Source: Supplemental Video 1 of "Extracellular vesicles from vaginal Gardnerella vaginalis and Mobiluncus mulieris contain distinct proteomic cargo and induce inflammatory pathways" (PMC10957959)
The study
The authors isolate extracellular vesicles (bEVs) from cultures of three vaginal bacteria, Lactobacillus crispatus, Gardnerella vaginalis and Mobiluncus mulieris, and test how human cervical, vaginal and immune cells interact with them. A preparation from bacteria-free culture medium is the control.

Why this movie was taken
It is one of twelve live recordings pairing each vesicle type, or the control, with each of three epithelial cell lines. Here, living human endocervical epithelial cells (End1/E6E7) are exposed to L. crispatus bEVs. Cells were stained with a CytoPainter dye (green); bEVs were labelled with rhodamine B isothiocyanate (red) and added at 10^9 per dish of 2 x 10^5 plated cells. Single confocal field, both colours merged. The caption gives 30 min to 1 h of exposure; the methods give one image per minute for 30 min, played at 6 frames per second. The file has 46 frames, which does not match, so the exact time per frame is uncertain. No clock or scale bar is visible in the frames supplied.

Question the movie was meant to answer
Where is the red vesicle label relative to the green cells, and does this change during the recording?

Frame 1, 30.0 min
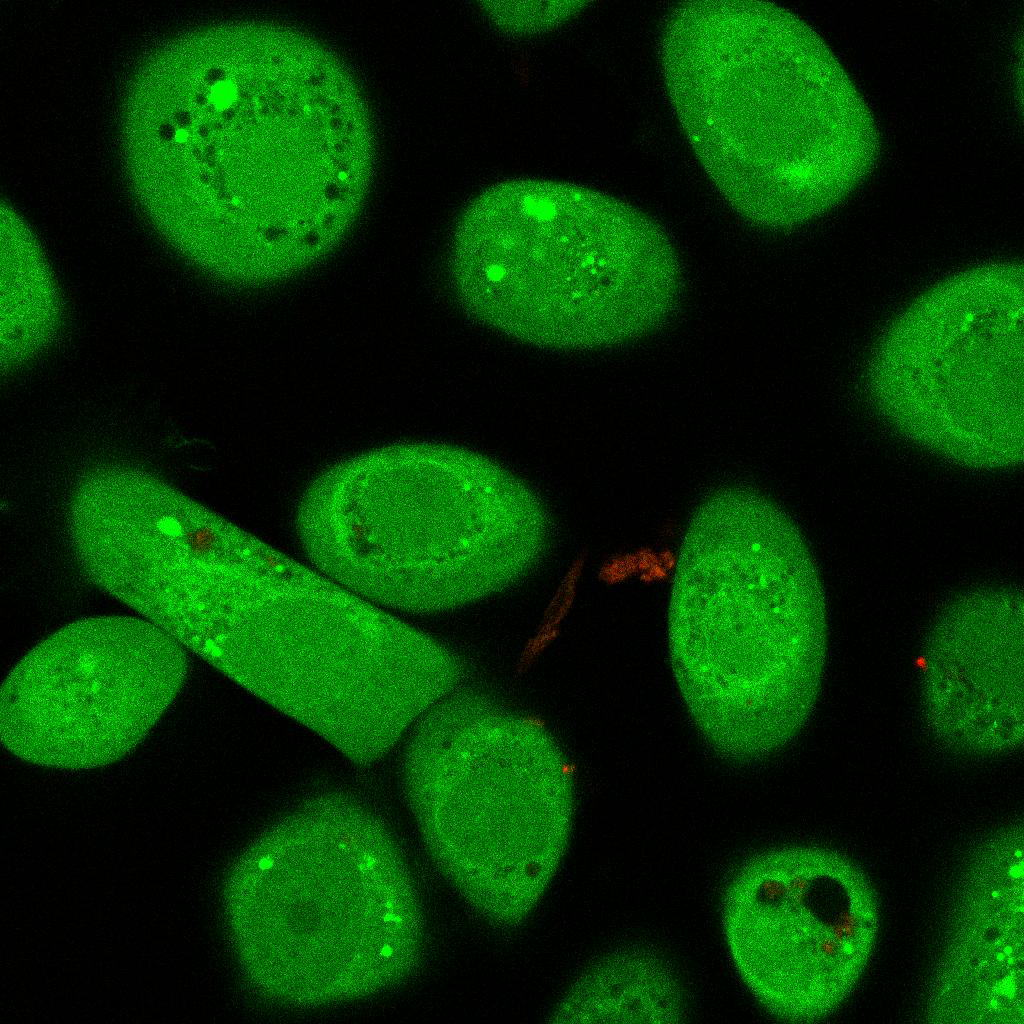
These are human endocervical cells, from the mucus-secreting epithelium that lines the cervical canal, grown here as a sparse layer. Such cells continually take up surface membrane and fluid and sort them through endosomes toward recycling or lysosomes. Bacterial vesicles are membrane-bound parcels of proteins, lipids and nucleic acids, generally too small to resolve singly here, so each visible rhodamine spot is probably a cluster or a loaded compartment. The experiment asks whether *L. crispatus* vesicles stay outside, bind the surface or enter.

By this first frame, after roughly 30 min of exposure, some label already appears to be inside. CytoPainter fills the cell bodies, with nuclei as smooth areas ringed by granular, vacuole-rich cytoplasm. Rhodamine signal sits in that cytoplasm in the elongated cell, beside the nucleus of its oval neighbour, in or next to dark vacuoles of a strongly vacuolated cell, and very faintly beside the nucleus of the polygonal cell below the elongated one. Where it coincides with gaps in CytoPainter, it is probably held in endosomes or lysosomes rather than free in cytosol. Two other cells carry bright spots at their margins, consistent with surface binding, while large clumps remain between cells, perhaps aggregated vesicles or labelled debris. Endocervical cells given the bacteria-free preparation also show a few dimmer deposits beside vacuoles, but almost no clumps outside, so autofluorescent lysosomal material or carried-over dye could supply part of the internal signal. One optical section cannot prove entry, and rhodamine detached from vesicles could look similar.

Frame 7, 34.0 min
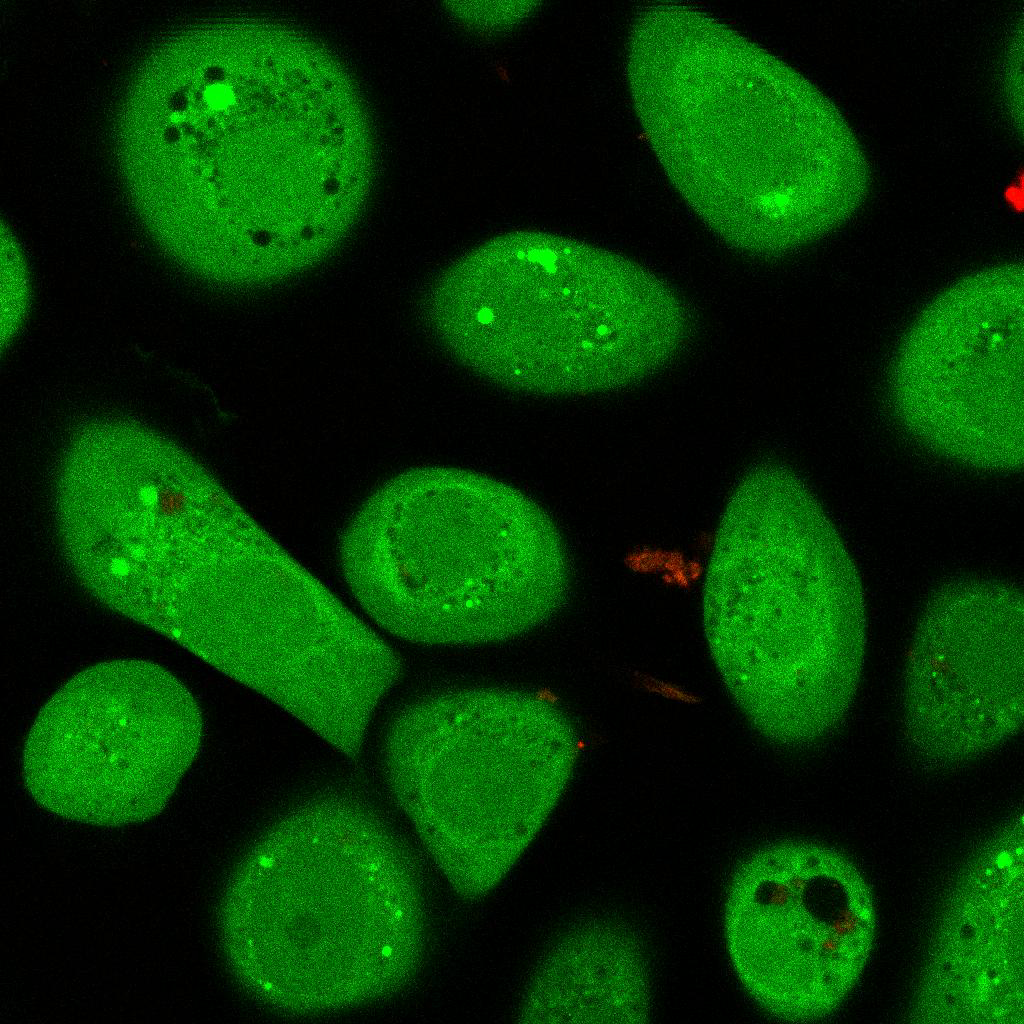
The cells are crawling and changing shape, and most of their rhodamine moves with them, which strengthens the case that it is held inside or firmly attached. The elongated cell shifts away from its neighbours, broadening at its leading end and narrowing behind. Its rhodamine patch keeps its place beside the same bright CytoPainter body, as expected of cargo in an endosome or lysosome. The teardrop-shaped cell becomes triangular while its marginal spots ride along. The large clump also follows its moving oval neighbour, so it may be tethered to a thin cell edge outside this plane. The free sliver instead vanishes and returns reoriented, so it is probably loose. From about 32.7 min a second, much brighter clump comes into view at the edge of the field, outside any visible cell.

The cell at the far side loses its bright marginal spot by 33.3 min. Faint label in its nearby cytoplasm was already there at 30.0 min and does not brighten in step, so the loss looks like detachment or movement out of plane rather than transfer inward. The vacuolated cell stays put, with label still around its vacuoles. There is no general rise in cell-associated label.

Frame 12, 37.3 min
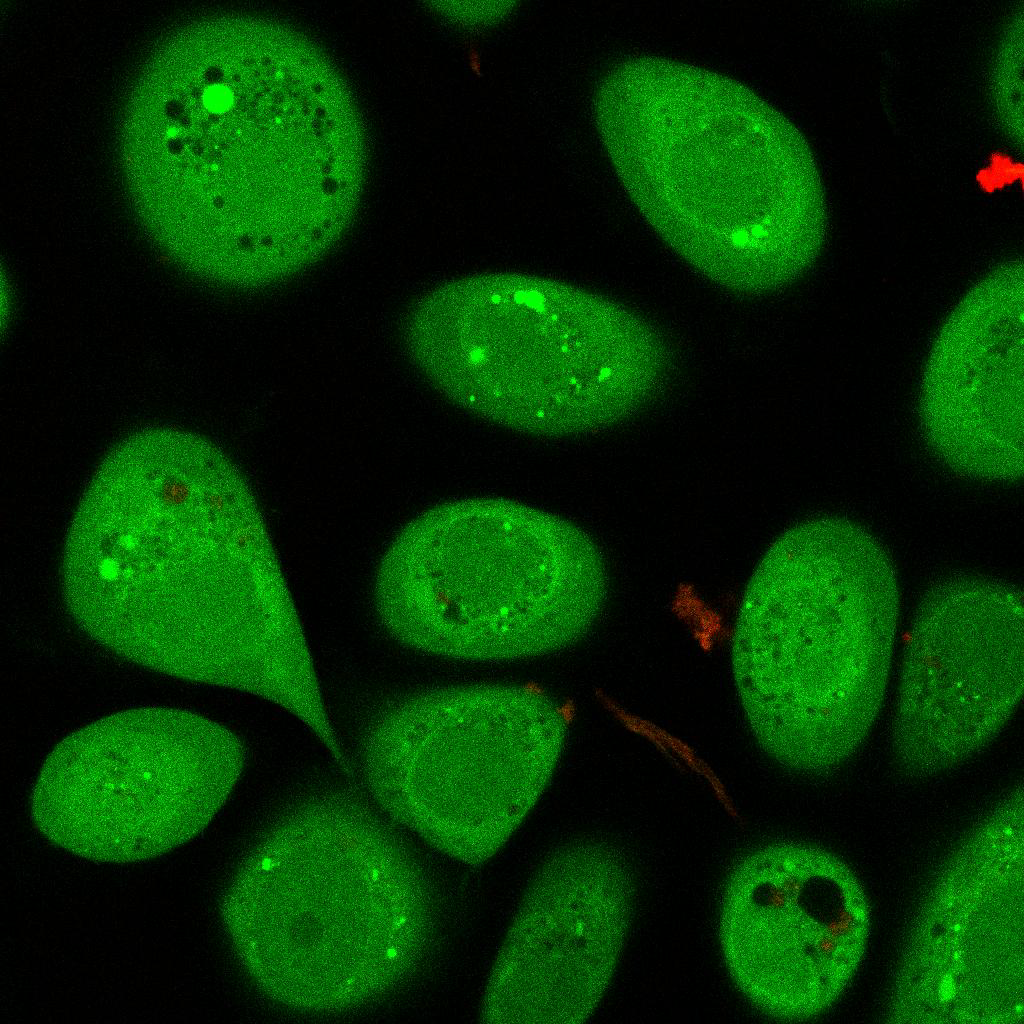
The elongated cell is pulling in its rear: the trailing half narrows steadily into a thin tail still anchored beside its neighbours, while the body rounds up. Actomyosin contraction against lingering adhesions probably drives this. Its rhodamine patch stays in the broad end, but the bright CytoPainter body beside it is no longer there by the end, so they are probably separate organelles, not one compartment as their pairing might have suggested. The small oval cell keeps its faint perinuclear label next to a dark vacuole, and the vacuolated cell keeps its deposits.

The cell near the large clump rounds up and moves toward the far-side cell, with the clump turning as it trails behind, which supports surface tethering. The far-side cell's bright marginal spot returns early in the interval at the same margin, so it had more likely left this plane than entered the cell. The loose sliver now shows as a long, flexible strand, too large to be a single vesicle and perhaps label stuck to mucus or debris. Cells still show no clear gain in internal label.

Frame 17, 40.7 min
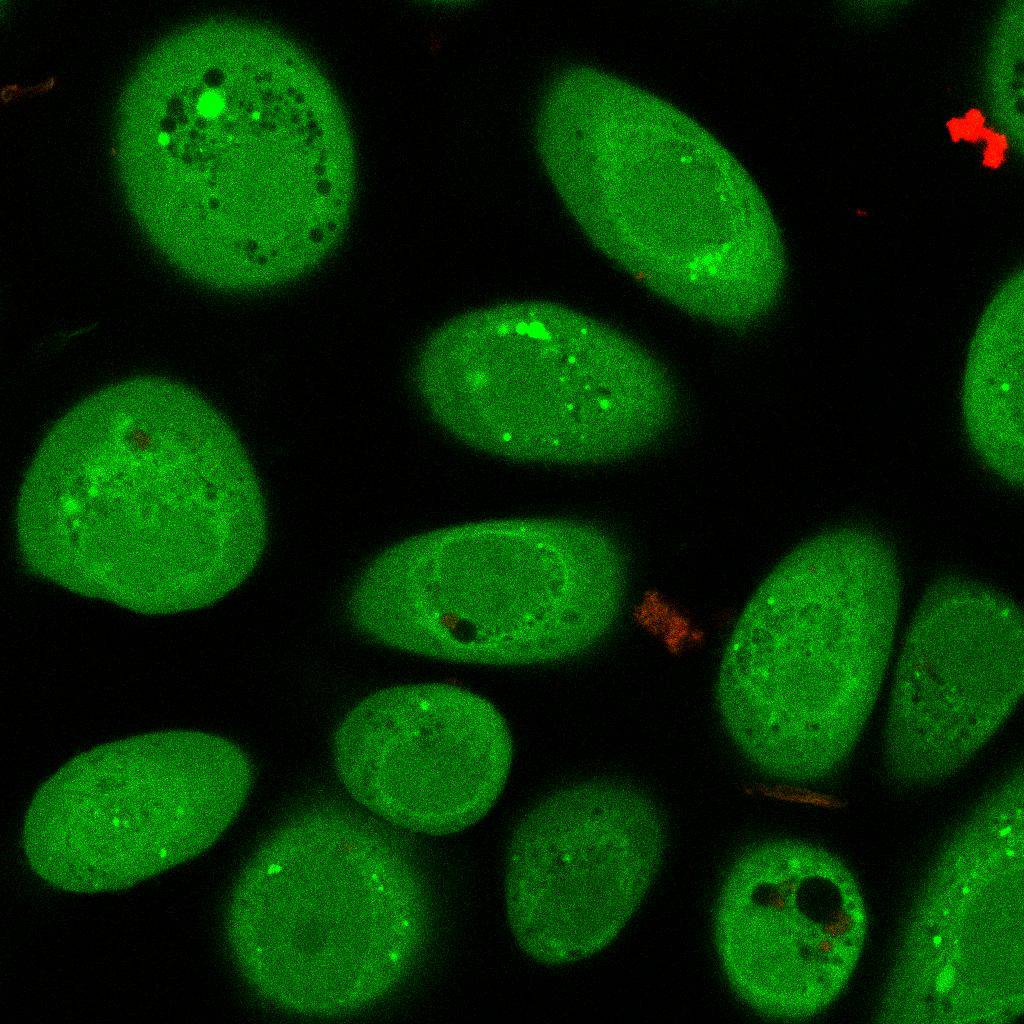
The elongated cell releases its rear. Its anchored tail holds while thinning, then lets go between 38.7 and 39.3 min; within one frame it is mostly drawn into the body, which then rounds up. Such a slow-then-sudden course fits contractile tension overcoming the last adhesions. The triangular cell also loses its corner and rounds up by the end. The internal rhodamine patch survives this recoil in the broad end, as expected of enclosed cargo. A bright CytoPainter body is beside it again at 40.0 min, so its earlier absence was weak evidence that the two are separate organelles.

In the small oval cell, label becomes clearer beside an enlarging dark vacuole, perhaps endolysosomal accumulation or fusion, though a focal shift could do this. The triangular cell loses its marginal spots by 38.7 min without comparable label appearing inside, so detachment or movement out of plane is as likely as uptake. The large clump now sits farther from its oval neighbour, weakening my tethering idea, while the strand keeps drifting and turning.

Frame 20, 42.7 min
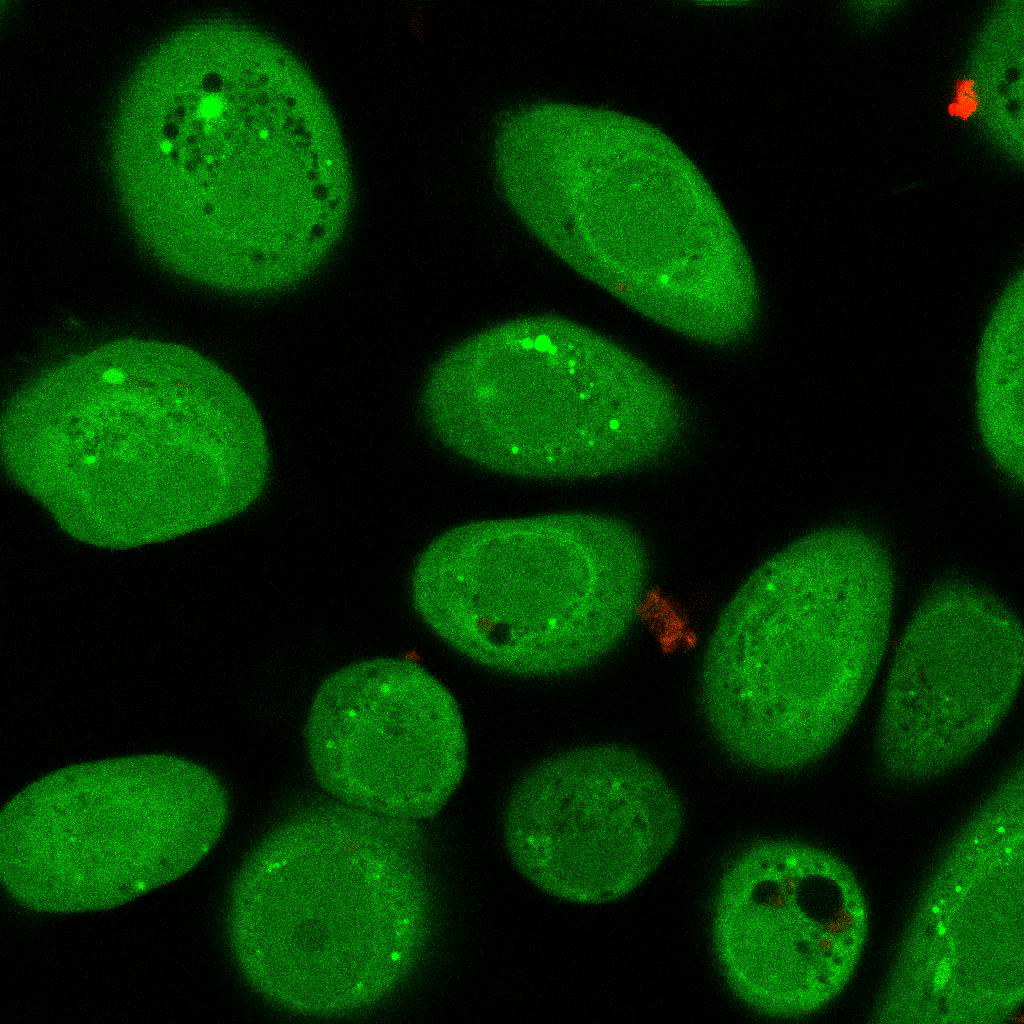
After releasing its tail, the elongated cell does not stay round: it spreads into a broad lobe on one flank while its opposite margin pulls in, with the nucleus lying toward the retracting side. That is probably a new front forming as contraction gives way to actin-driven spreading. Its rhodamine patch stays beside the bright CytoPainter body until 42.0 min, then thins to faint traces; the compartment may be tilting out of plane or splitting, so this is not evidence of degradation.

Two other cells meet label now. The bright clump outside a partly visible cell at the field's edge comes up against it, and between 41.3 and 42.0 min begins to overlap the cell's rim. In the oval cell to its left, a small rhodamine spot that lay right at the margin at 40.7 min is slightly inside the outline by 42.7 min. Either could be the start of uptake, or attached label carried above or below the plane.

The small oval cell retracts its pointed end and advances until it meets the nearly stationary large clump, its label travelling with the dark vacuole. The adjoining round cell moves the other way carrying a marginal spot, with no inward movement. The vacuolated cell's deposits persist, and internal label still shows no general rise.

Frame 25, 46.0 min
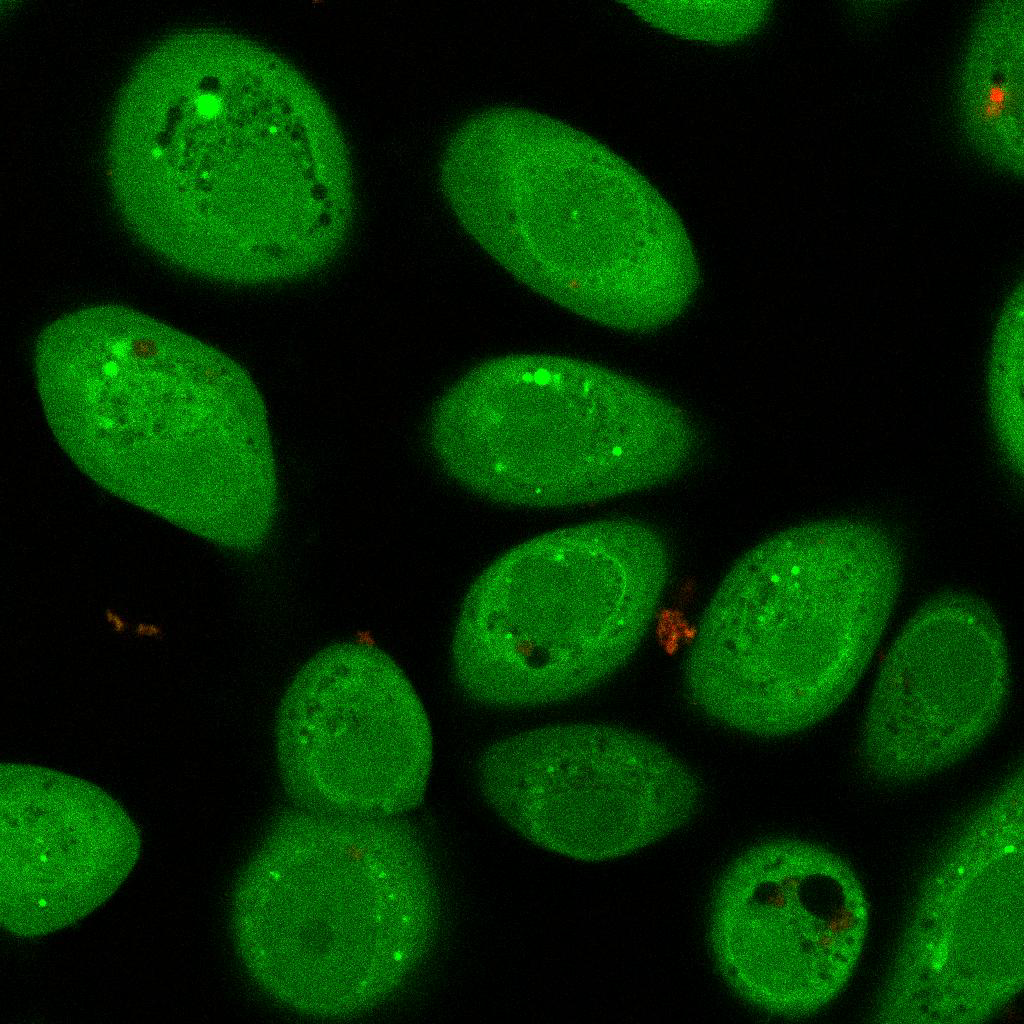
Two cells now give the movie's best candidates for uptake. In the cell only partly in view, the bright rhodamine clump overlaps the margin until about 44.0 min, then comes within the cell's outline. By 46.0 min it sits beside a dark vacuole, smaller and partly fainter. The cell's edge advances only slightly while the clump shifts inward several times as far, so overrunning explains little of it. Actin-driven engulfment could do this, but so could rearward surface flow carrying an attached clump above or below this plane. The smaller signal may be only a focal change.

In the oval cell to its left, the small marginal spot moves steadily inward without fading and by 46.0 min lies in the cytoplasm between edge and nucleus. This is what endocytosis followed by inward transport would look like, though surface flow remains possible. The polygonal cell's faint perinuclear spot also brightens; the cell hardly moves, so this is gradual loading or a slow focal shift.

The elongated cell repolarizes, pushing out a broad end and drawing the opposite end to a point. Its rhodamine patch returns by 44.0 min beside the bright CytoPainter bodies and ends in a rounded, CytoPainter-poor compartment. My earlier suggestion of splitting is therefore less likely than a focal shift, and an endolysosome more likely.

The round cell still carries its spot at its tip without drawing it inward. Other internal deposits persist without a general rise.

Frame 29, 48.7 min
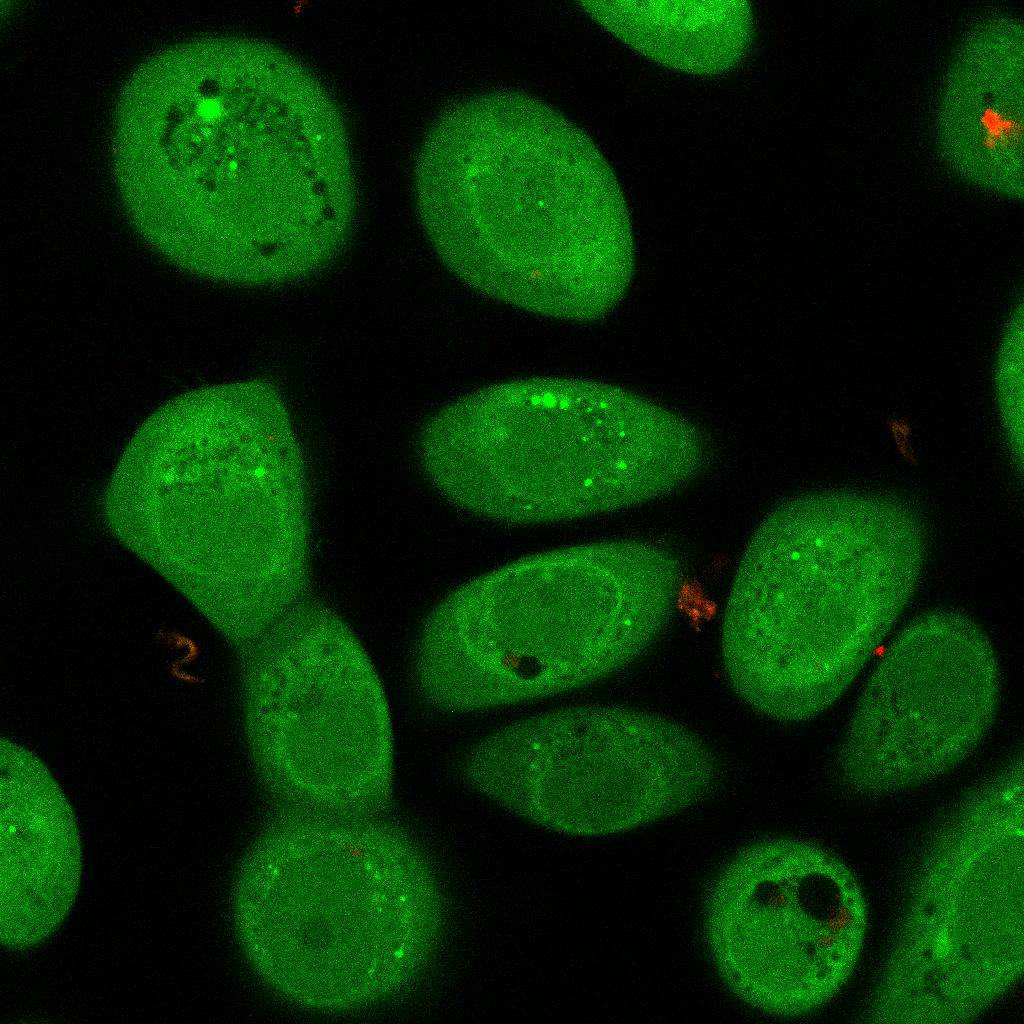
The elongated cell reverses its polarity: its pointed end now leads, and it pulls in its broad end abruptly between 47.3 and 48.0 min, as a rear. Only after that recoil does the pointed end reach the round cell, by 48.7 min. Fine fibres remain outside the shortened margin, probably retraction fibres still holding old adhesions. The rhodamine-loaded compartment and its bright CytoPainter neighbours leave view together in that recoil, while faint label persists in the cytoplasm. Displacement out of plane fits better than degradation or release.

The round cell's marginal spot fades as the two cells meet, with no matching label appearing inside; it may have been displaced or trapped at the contact.

In the partly visible cell, the clump suddenly looks larger and irregular at 48.7 min. Its earlier shrinkage was therefore probably focal, and CytoPainter still shows across much of it, so it could lie on the cell's upper or lower surface. The small spot in the oval cell to its left keeps its brightness and lies farther from the margin, so that candidate for uptake holds up better. The polygonal cell's perinuclear spot stays brighter than at the start.

A bright spot also appears in the narrow gap beside the far-side cell, consistent with surface label. Other internal deposits persist without a general rise.

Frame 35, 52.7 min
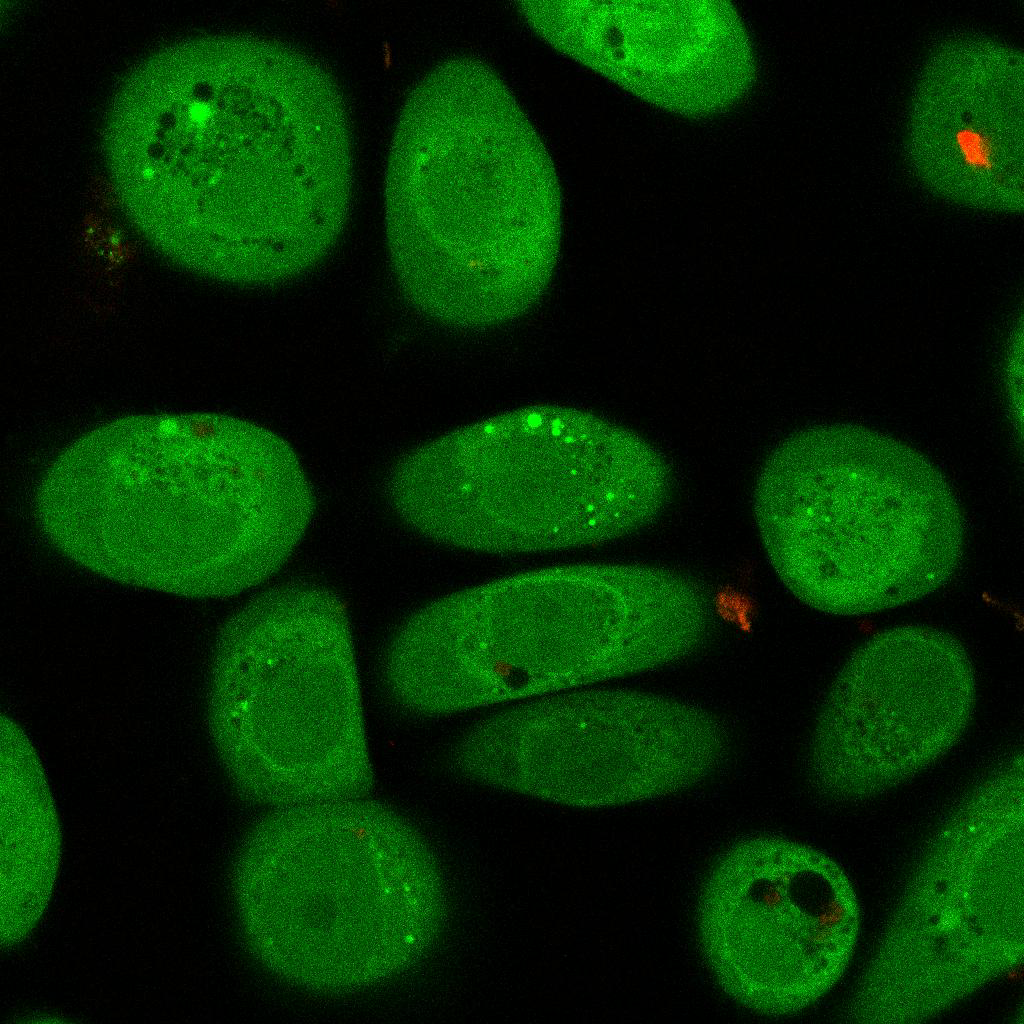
The elongated cell keeps its cargo through another shape change. It spreads sideways while still joined to its neighbour, then mostly draws in its pointed contact and corner between 52.0 and 52.7 min, leaving an oval body, probably as tension overcomes adhesion. Its rhodamine-loaded compartment reappears beside a bright CytoPainter body, supporting displacement out of plane rather than degradation or release.

In the central cell, bright CytoPainter bodies disperse along the nuclear rim, probably by microtubule transport. They carry no evident rhodamine, so not every such body is a destination for the label.

The cell beside the far-side cell crawls away, but the rhodamine spot in their gap lags, ending faintly at its rear without entering. The small oval cell lengthens at both ends while its centre stays in place. The large clump shifts ahead faster than the cell's front, opening a gap, so pushing alone does not explain its movement.

In the partly visible cell, clump and vacuole travel together, so the clump is firmly attached or inside. It turns from irregular to a smoother oval, but CytoPainter still shows across it at 52.7 min, so cytoplasm may overlie it. In the oval cell to its left, the small spot now lies deep in the cytoplasm near the nucleus.

Mixed CytoPainter and rhodamine specks appear beside the large vacuole-rich cell, perhaps shed fragments or a thin protrusion. Internal label shows no general rise.

